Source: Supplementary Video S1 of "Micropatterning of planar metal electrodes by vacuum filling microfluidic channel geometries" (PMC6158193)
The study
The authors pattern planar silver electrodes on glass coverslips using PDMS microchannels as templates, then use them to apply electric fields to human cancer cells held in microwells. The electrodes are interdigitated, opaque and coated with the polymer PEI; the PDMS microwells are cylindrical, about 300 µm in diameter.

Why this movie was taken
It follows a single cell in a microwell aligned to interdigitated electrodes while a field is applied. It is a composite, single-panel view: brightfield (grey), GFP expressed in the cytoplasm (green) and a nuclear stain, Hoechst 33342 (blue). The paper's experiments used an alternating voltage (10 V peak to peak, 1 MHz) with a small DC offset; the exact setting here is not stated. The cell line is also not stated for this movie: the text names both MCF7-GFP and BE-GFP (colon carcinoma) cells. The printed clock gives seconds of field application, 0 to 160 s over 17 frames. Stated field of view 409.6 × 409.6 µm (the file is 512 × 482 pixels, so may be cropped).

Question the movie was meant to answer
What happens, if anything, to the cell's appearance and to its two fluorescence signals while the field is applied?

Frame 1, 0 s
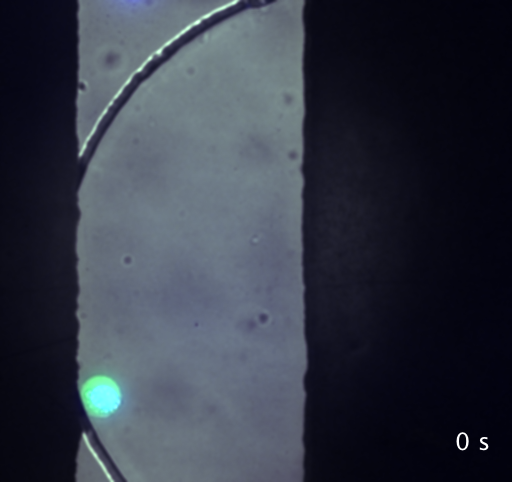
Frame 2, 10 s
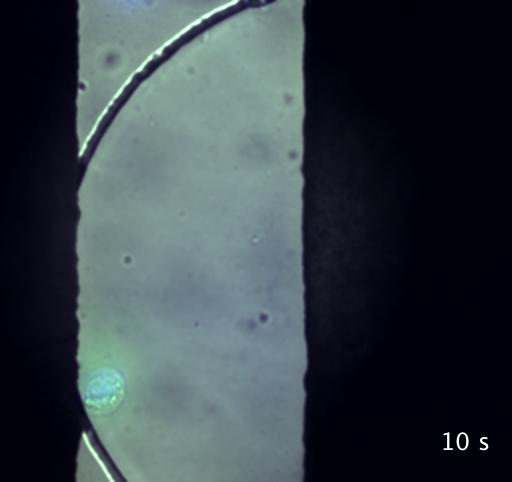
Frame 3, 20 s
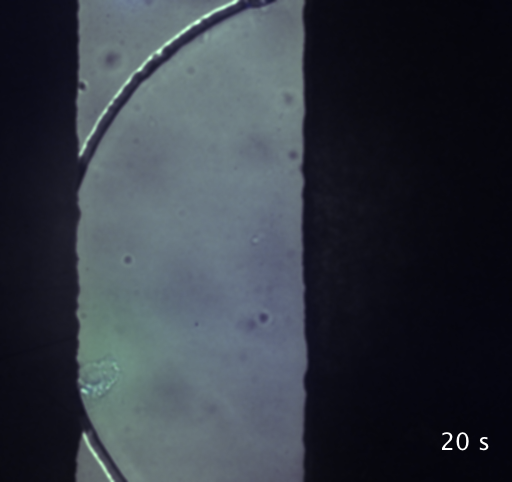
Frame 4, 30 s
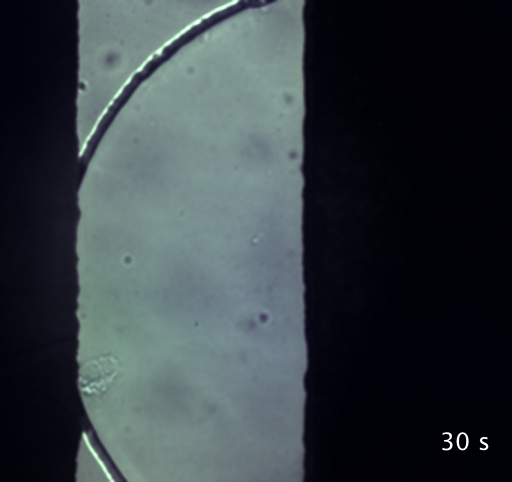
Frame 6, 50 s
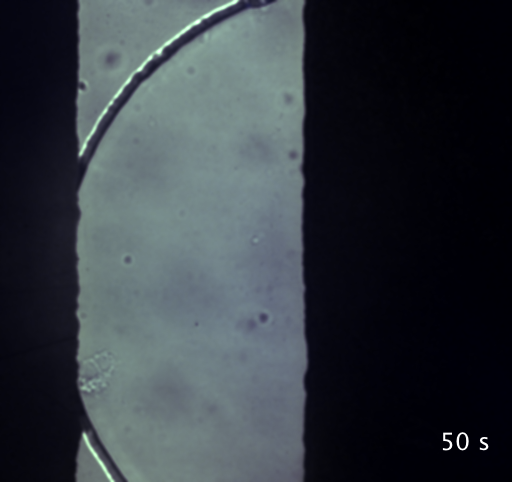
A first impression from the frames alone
The cell empties of GFP while still rounded, then collapses about 10 s later. Seen: at 0 s the cell is round with GFP retained to its border. At 10 s most GFP lies in an outside cloud, yet a smooth outline about 10% wider persists. At 20 s the outline is ragged and smaller. Known: pores wide enough for GFP (about 27 kDa) would normally let ions and osmolytes equilibrate. Inference: the cortex or residual impermeant macromolecules may hold the shape briefly after the protein barrier fails, so permeabilisation and mechanical failure appear as two separate steps. Alkaline lysis at an electrode could give the same order.

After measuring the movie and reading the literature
Cell leaks while its round outline still shows
In the only cell filmed, one frame taken 10 s into the field shows green protein leaking out while a round, slightly enlarged outline is still visible; in the next frame the round outline is gone and a ragged residue remains.

The tests this idea needs cannot be run: there is one cell, one intermediate frame, no field-off movie, and no membrane or actin marker. The two-step mechanism is therefore untested.

What is seen is narrower, in 1 of 1 cell and 1 of 17 frames. At 0 s the cell is round and full of GFP. At 10 s a round rim persists, its radius up from about 22 to 25 px; its angular consistency, 0.68, exceeds all 60 empty-field searches. A green cloud meanwhile extends beyond the initial glare halo, 9.8 against 2.3 units at 48 px. By eye the smooth rim is absent at 20 s and a ragged residue remains. Automatic rim detection does not prove its loss, since the residue's own edge scores 0.65.

The stronger wording fails. The cell has not emptied at 10 s: the interior is at 43.8 against 19.1 just outside, and the excess reaches about 4% of visible signal only at 20 s. The inside step survives different unmixing factors. Completion of GFP loss and loss of the rim thus share one unsampled interval, and their separation is unknown. Clipping at 0 s and frame-wise scaling prevent a calibrated loss. Whether the granular core shrinks is unresolved: areas agree at 10 and 20 s only at a permissive threshold. Nuclear dye falls over the same frames, so loss is not confined to GFP.

The cloud is about twice as bright above the cell as below. A tear, flow or the nearby well wall could produce that, and it weakens any dating of the leak from cloud width; the 1-3 s estimate is order of magnitude only.

The best reading is ordinary progressive lysis caught midway: leakage, probable swelling, then loss of the outer shell. A local tear, a balloon around a retracted core, or chemical damage at the adjacent electrode remain possible; the paper's need for a DC offset keeps the last open. Cortical or macromolecular support is speculation here.

The paper reports fluorescence loss accompanied by membrane disintegration after 5 min, without within-cell timing in the passages read; Fig 4 and the supplement add none. Fig 3b seems, by eye, to show the same field at 0 and 0.1 V, so prior exposure is possible. The nearest known result is pyroptosis, where GFP loss proceeds although lysis is suppressed. What is left is one electrical snapshot of a known pattern.

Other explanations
1) Local tear with the rest of the envelope keeping shape (0.4 as the form of the leak; compatible with the main reading). For: cloud about twice as bright upward. Against: no gap or jet resolved; flow or the well wall below could give the same asymmetry; left side hidden by the electrode.
2) Electrode chemistry, e.g. alkaline damage, rather than electroporation (0.35). For: complete loss needed DC offset above 0.25 V and frequency mattered little; cell touches the electrode edge. Against: no pH readout, polarity unknown. Order of events does not discriminate.
3) Cortex or trapped macromolecules hold the shell as a distinct step (0.12). For: round rim while leaking. Against: GFP loss incomplete at 10 s; no marker; 1 frame.
4) The 10 s rim is a balloon or large bleb around a retracted core (0.35, overlaps main reading). For: pale shell around a granular core. Against: no membrane marker.
5) Artefact: glare, focus, bleaching, scaling (0.05 for the basic sequence). Against: cloud exceeds the 0 s halo; dust registered; shape changes in brightfield. For: clipping and scaling do spoil the fraction lost, and a focus change could contribute to the 3 px rim increase.

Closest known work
Nearest, PMC5682879 (opened): in pyroptotic macrophages permeability and swelling precede lysis, and cytosolic GFP and tdTomato are lost even when glycine suppresses lysis. Same: protein leakage separable from rupture. Differs: gasdermin pores, minutes, many cells, tested. Left as new here: one electrically lysed tumour cell, one frame showing leak with a round rim, without a tested order.
PMC10657445 (opened): swelling activates NINJ1-dependent membrane failure; PEG delays it. Differs: regulated necrosis.
PMC3217904 (opened): PGK1 and LDH leave HeLa cells without cell loss; BSA prevents release. Differs: no field, cells survive.
PMC4908161 (opened): detergent lysis by impedance; cites volume increase in lysis. Differs: 5 min sampling.
PMC6523307 (opened) and PMC3376563 (opened): 1 MHz AC lysis on chip; passages read give no protein-versus-outline order.
Not opened: PMC10987646, PMC9754625 (openings only).

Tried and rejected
Fraction of initial GFP lost: 0 s clipped, scaling varies. Dating the leak from cloud width: order of magnitude only; cloud lopsided and fitted widths not monotonic (1,509, 2,861, 2,364 px2). Claim that the core keeps its size: only at one threshold, withdrawn as a finding. Claim that the GFP disc coincides with the rim: narrowed, steepest fall lies 2-4 px inside. Automatic proof of rim loss at 20 s: failed to separate it from the residue edge. Residue segmentation in checks contaminated by the electrode edge. First radial profile off-centre.

